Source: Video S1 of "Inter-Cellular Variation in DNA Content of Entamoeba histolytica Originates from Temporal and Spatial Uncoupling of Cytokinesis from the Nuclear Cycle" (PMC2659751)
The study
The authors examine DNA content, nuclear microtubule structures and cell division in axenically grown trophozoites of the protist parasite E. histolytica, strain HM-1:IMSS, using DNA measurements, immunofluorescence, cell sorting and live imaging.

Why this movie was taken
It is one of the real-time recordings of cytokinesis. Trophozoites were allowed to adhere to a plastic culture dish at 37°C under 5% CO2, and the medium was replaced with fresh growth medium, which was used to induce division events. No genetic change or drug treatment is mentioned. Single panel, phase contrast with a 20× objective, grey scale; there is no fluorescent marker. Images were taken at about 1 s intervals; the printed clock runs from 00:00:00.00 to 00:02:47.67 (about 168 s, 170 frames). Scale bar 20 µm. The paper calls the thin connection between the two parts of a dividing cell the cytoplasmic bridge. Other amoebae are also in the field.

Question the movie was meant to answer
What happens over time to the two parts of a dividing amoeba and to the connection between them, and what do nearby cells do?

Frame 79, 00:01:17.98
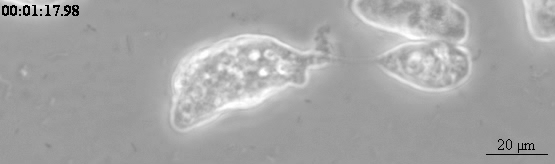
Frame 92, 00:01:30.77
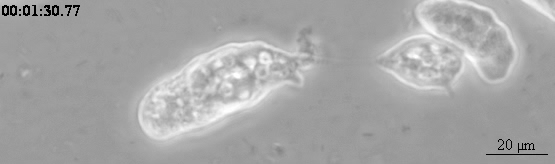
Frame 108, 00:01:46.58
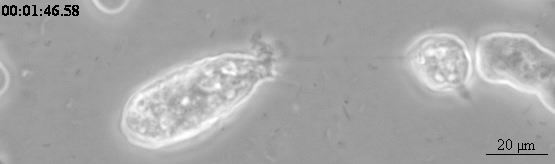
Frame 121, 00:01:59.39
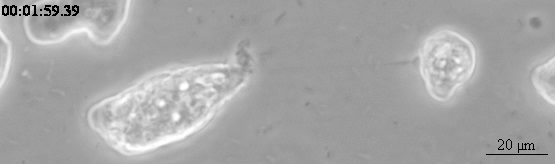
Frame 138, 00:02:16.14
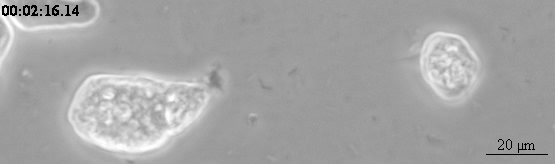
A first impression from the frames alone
The bridge fails in two steps: joint recoil first, a straight residual line afterwards. Seen: between 92.7 and 93.7 s the smaller body's inner end jumps back 3-4 µm and the larger body's bridge end about 2 µm, and the paired lines vanish. From about 99 s a single faint straight line spans the widening gap. Its far end later shifts with the larger cell while fixed specks on the plastic stay put. Inference: the load-bearing cortical or cytoskeletal core snaps first and a membrane tether outlives it, so mechanical separation and membrane scission would be separate events. A line of residue on the plastic is not fully excluded.

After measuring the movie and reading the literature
Amoeba bridge snaps back, but a thread survives
In two of two filmed divisions where the bridge stayed in view, the two halves of an amoeba suddenly sprang apart and yet a hair-thin thread was later seen linking them and following the moving cell.

What fails and what survives in this bridge cannot be tested here: there is no label and no fast imaging. What can be tested is the order of events, in two divisions.

In Video S1 a dividing Entamoeba stretches a thin bridge between a large crawling body and a small one. Between 92.74 and 93.74 s both ends spring apart. The small body's inner end moves 2.4-3.2 µm, and the large cell's rear moves 2.7 µm the other way, about 2.2 µm more than its usual advance. The large cell's front does not jump, the clock is regular and a mark on the plastic stays put. The gap step is the largest of 60 intervals. This is release of tension along the bridge.

For four frames no line is found, and a line as dark as the one before or after would have been. From 98.7 to about 134 s a straight line spans the gap. It tilts as the large cell drifts, moving 4-5 µm at a fixed column, so it is a suspended thread, not a trail. Separated cells are unlikely to regrow such a line, but continuity through the blank frames is inferred.

Video S3 supplies that step. Its gap widens by 8.8 µm in one 1.56 s interval. A thread is weak in the next frame and firm in the one after. It swings through about 40 degrees, passes 80 µm and is still detectable at 4:05, while fixed marks hold within 1-2 px. The authors call this movie aborted and Video S1 ruptured, yet the first step looks alike. Video S2 is hidden by a helper cell. The count is therefore 2 of 2 events with a visible bridge, and continuity was directly followed in 1.

Several measurements do not favour a snapped core with a surviving membrane tube. The S1 bridge was already as faint as the later thread. In both movies the thread later darkens, so focus or tautness is changing. A double line, which the first reader saw vanish at recoil in S1, appears after recoil in S3. The source reports no longitudinal actin fibres in extended bridges. Fast thinning of one continuous tube remains a real rival.

The paper partly has this: Fig. S2A labels the line as bridge after the recoil and marks severed ends only at 83 s. The cytokinesis text and Discussion mention no recoil. The nearest outside result is in HeLa cells, where the microtubule cut precedes the membrane cut; taut bridges are known to recoil when cut by laser. What is left is a small, measured amoeba case.

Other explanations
1. Residue on the plastic: rejected, about 0.03. The line moves 4-5 µm sideways in S1 and turns about 40 degrees in S3 while fixed marks stay.
2. Continuous tube thinning fast by drainage or cortical flow, no core rupture: about 0.3; not distinguishable here.
3. Release of the small body's adhesion as main cause: about 0.15. For: its outer end also moves 1.5 µm, it rounds up, and in S1 a neighbour touches it and might tug. Against: it moves away from the bridge while the other end jumps the opposite way; in S3 no neighbour is in clear contact at frame 20.
4. Two strands, one snaps: about 0.15. For: paired lines before recoil in S1. Against: in S3 the double profile appears after recoil and merges by frame 28, which fits a tube or defocus better.
5. Focus change: cannot cause opposite displacements; likely contributes to the line's disappearance and darkening.
6. Dropped frames or stage jump: rejected in S1; in S3 the clock is regular at frames 20-21 and static marks hold.

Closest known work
PMC2659751 (source, opened): same events, shows the line as bridge; no recoil or order of steps in the sections read.
PMC10908825 (nearest outside paper, opened passages): in HeLa the microtubule cut (about 90 min after furrowing) and membrane cut (on average 185 min later) are separate events. Same: inner link parts before membrane. Differs: human midbody, enzymatic, hours, identified parts.
PMC9730121 (opened passages): bridges under nN tension recoil when laser-cut; traction-mediated cytofission in Dictyostelium. Same: tension and recoil. Differs: no thread surviving spontaneous recoil in the passages read.
PMC5735089 (opened passages): Dictyostelium thread lasts about 59 s to final cut; without adhesion all fail and fuse. Same: thread stage, need for traction. Differs: no recoil step in the passages read.
PMC6562445 (opened passages): midwife cytokinesis; no recoil or tether there.
PMC6721605 (abstract only): Dictyostelium dynamins at the bridge.
Left as new: the timing and size of a spontaneous recoil that precedes loss of the thread in E. histolytica, 2 events.

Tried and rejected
Dropped frames. Stage drift. A first patch registration gave false 14 px shifts at frames 112-115, when a neighbour had entered the patch. Debris centroid by fixed threshold found no pixels and was not used. First S3 static-mark search locked onto the printed clock and was discarded, then repeated away from it. Whole-gap fits in frames 95-97 locked onto drifting specks; restricted search with injected lines put a limit instead. Gap-threshold steps at 120-122 not supported by registration or images. No second sideways recoil found at thread loss; the same kind of measure sees the 7.3 px jump at frame 94. Video S2 covered by a helper cell.

